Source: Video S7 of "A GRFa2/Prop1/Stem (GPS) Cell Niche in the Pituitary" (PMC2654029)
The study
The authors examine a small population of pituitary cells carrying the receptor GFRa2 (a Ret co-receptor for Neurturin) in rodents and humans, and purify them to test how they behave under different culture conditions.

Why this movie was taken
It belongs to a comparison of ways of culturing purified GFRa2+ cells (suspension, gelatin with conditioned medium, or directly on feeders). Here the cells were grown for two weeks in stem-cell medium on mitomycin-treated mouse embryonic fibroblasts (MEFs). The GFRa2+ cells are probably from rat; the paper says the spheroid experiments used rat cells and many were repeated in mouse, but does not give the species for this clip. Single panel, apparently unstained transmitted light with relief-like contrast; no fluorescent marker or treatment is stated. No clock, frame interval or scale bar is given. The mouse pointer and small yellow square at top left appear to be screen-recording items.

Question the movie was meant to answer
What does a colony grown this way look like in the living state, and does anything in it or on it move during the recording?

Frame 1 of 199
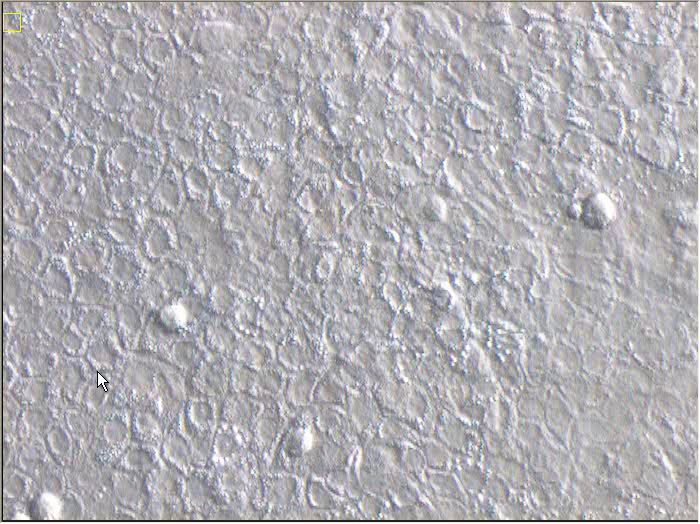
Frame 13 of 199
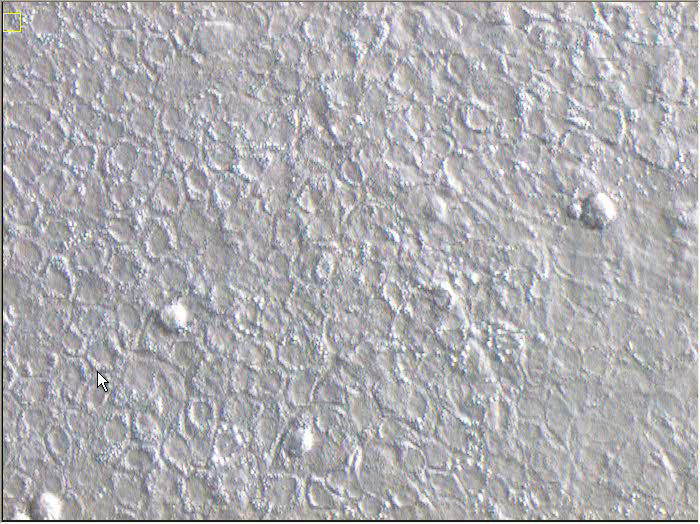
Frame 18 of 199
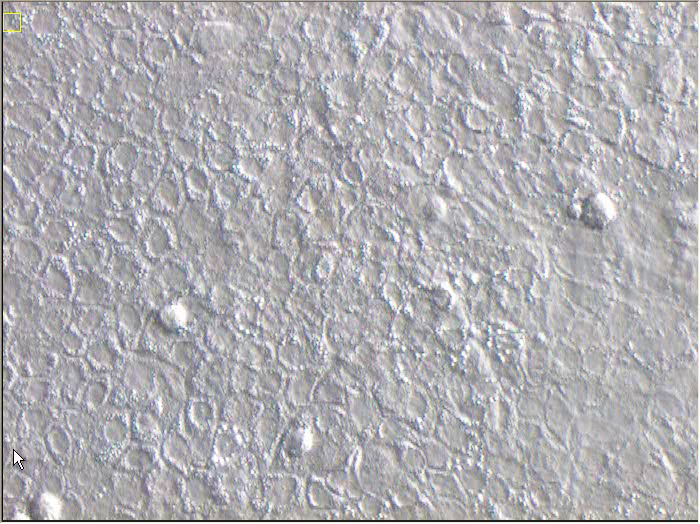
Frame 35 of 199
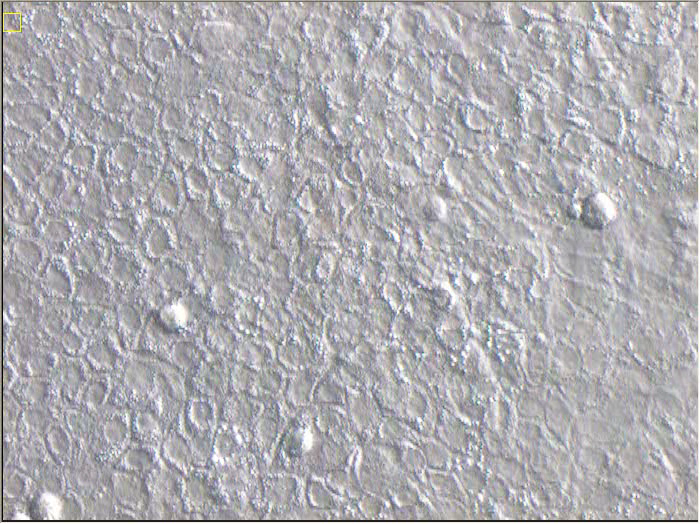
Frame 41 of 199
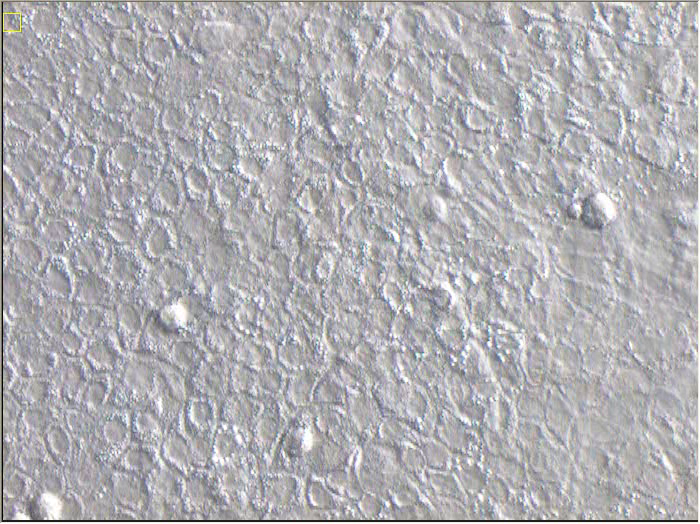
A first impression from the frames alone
A few scattered cells in a flat feeder-grown colony keep fast surface motion throughout, probably beating cilia. Seen: the frame-by-frame notes record texture changing typically three to ten times more than in the surrounding sheet, in fixed places and through the focus change; the sparse contact sheets cannot show this by themselves. Known: the rat pituitary cleft lining contains multiciliated cells. Inference: a minority of cells in the attached colony, likely pituitary-derived, keep or regain motile cilia after two weeks on feeders. Cilia are not resolved, so particles jittering in swollen cells or vacuoles remain possible.

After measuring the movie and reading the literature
Patches of beating cilia, as authors state
Seven cell-sized spots in a flat colony of pituitary cells flicker quickly and steadily through the whole clip, which fits the authors' own caption that cilia beat on the colony's surface, although no cilium can be seen directly.

What counts against the ciliary reading comes first. None of the seven active spots has a beat peak that repeats in two separate stretches more strongly than controls; the best is matched by 8% of control positions. Only one of seven moves in a clearly preferred direction. My measure also failed to isolate the cilia of the spheroid in Video S3, where the whole spheroid moves. No cilium is resolved, the frame interval is unknown, and no staining or inhibitor exists for this clip.

The flicker itself is real. The movie refreshes the whole picture every twelve frames and drifts by no more than 0.2 pixel. With refresh steps excluded, seven places change 2.6 to 6.2 times more than the surrounding sheet, in the same positions before and after the focus change, and weakly even in independently coded refresh frames. Elsewhere nothing exceeds 1.49 times, so the gap is clean. All seven are raised in all fifteen blocks tested and their centres barely move. The only other spots, at lower left early on, lie where the mouse pointer was.

What moves is inferred. The fluctuation is fast, and in the strongest spot it forms oblique stripes. Hair-like projections are visible by eye in Video S3. I put beating cilia at about 80%, partly on the strength of the authors' caption, since they presumably saw the culture live. Particles jittering in vacuoles, at about 15%, would also stay in place and give a broad spectrum. Videos S4 to S6 show free spheroids and cannot test a feeder-grown colony.

The biology is not new. The legend of this clip says 'with cilia beating on the surface', the text says such colonies 'display cilia', and the Figure S3 legend places them at the apical pole. The figure, enlarged, is too low-power to show any. The nearest other paper opened reports GFRa3 in cilia-like structures of niche cells in tissue.

What is left is a count: seven spots, 1.4% of one field. Cell-like units number roughly 325-533, but that count is uncalibrated. Added synthetic flicker is missed at 2 grey levels and always found at 4, so weaker or unfocused beating elsewhere remains possible. Nothing shows that these cells carry GFRa2, that they are not feeder cells, or that cilia were retained rather than newly made. Staining the same cells for acetylated tubulin, FOXJ1 and GFRa2 after high-speed imaging would settle it.

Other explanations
1. Particles jittering in vacuoles or swollen/dying cells: about 15%. For: broad spectrum without a beat peak, spotty modes in patches 2 and 3, no directionality in 6 of 7; fixed position is equally expected. Against: stripes in the strongest patch, the caption.

2. Compression, shimmer, focus or drift: about 2%. Against: a clean gap (1.49x elsewhere against at least 2.6x), present in refresh frames, unrelated to contrast, unchanged through the focus change.

3. Ruffling, trapped debris or motile contaminants: about 3%. For: trapped matter could stay put. Against: activity centres stay within about 1 px SD.

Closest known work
Nearest: PMC2654029 (source; opened by keyword passages and the legends section, not read in full). Same clip, same finding. Left over: a map and a count of seven spots, which is description, not a new phenomenon.

PMC7543094 (opened, cilia passages): GFRa3 at the apical pole of pituitary niche cells in structures suggesting cilia; tissue, not culture, and no beating in the passages returned.

PMC5882946 and PMC4730319 (rat pituitary stem cells; opened by keyword): no match for cilia or cilium.

PMC9333987 and PMC10442803 (pituitary organoids): search openings only.

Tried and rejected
Beat peak: simple search and a joint two-stretch test against 150 controls: 0 of 7. Directionality: 1 of 7. S3 cilia as positive control, plain, registered and as a ring around the outline: whole-spheroid motion and an imperfect outline mask dominate, and the ring sectors show no clear excess at the ciliated lower pole. Cell count by blob detection depends on the scale chosen.

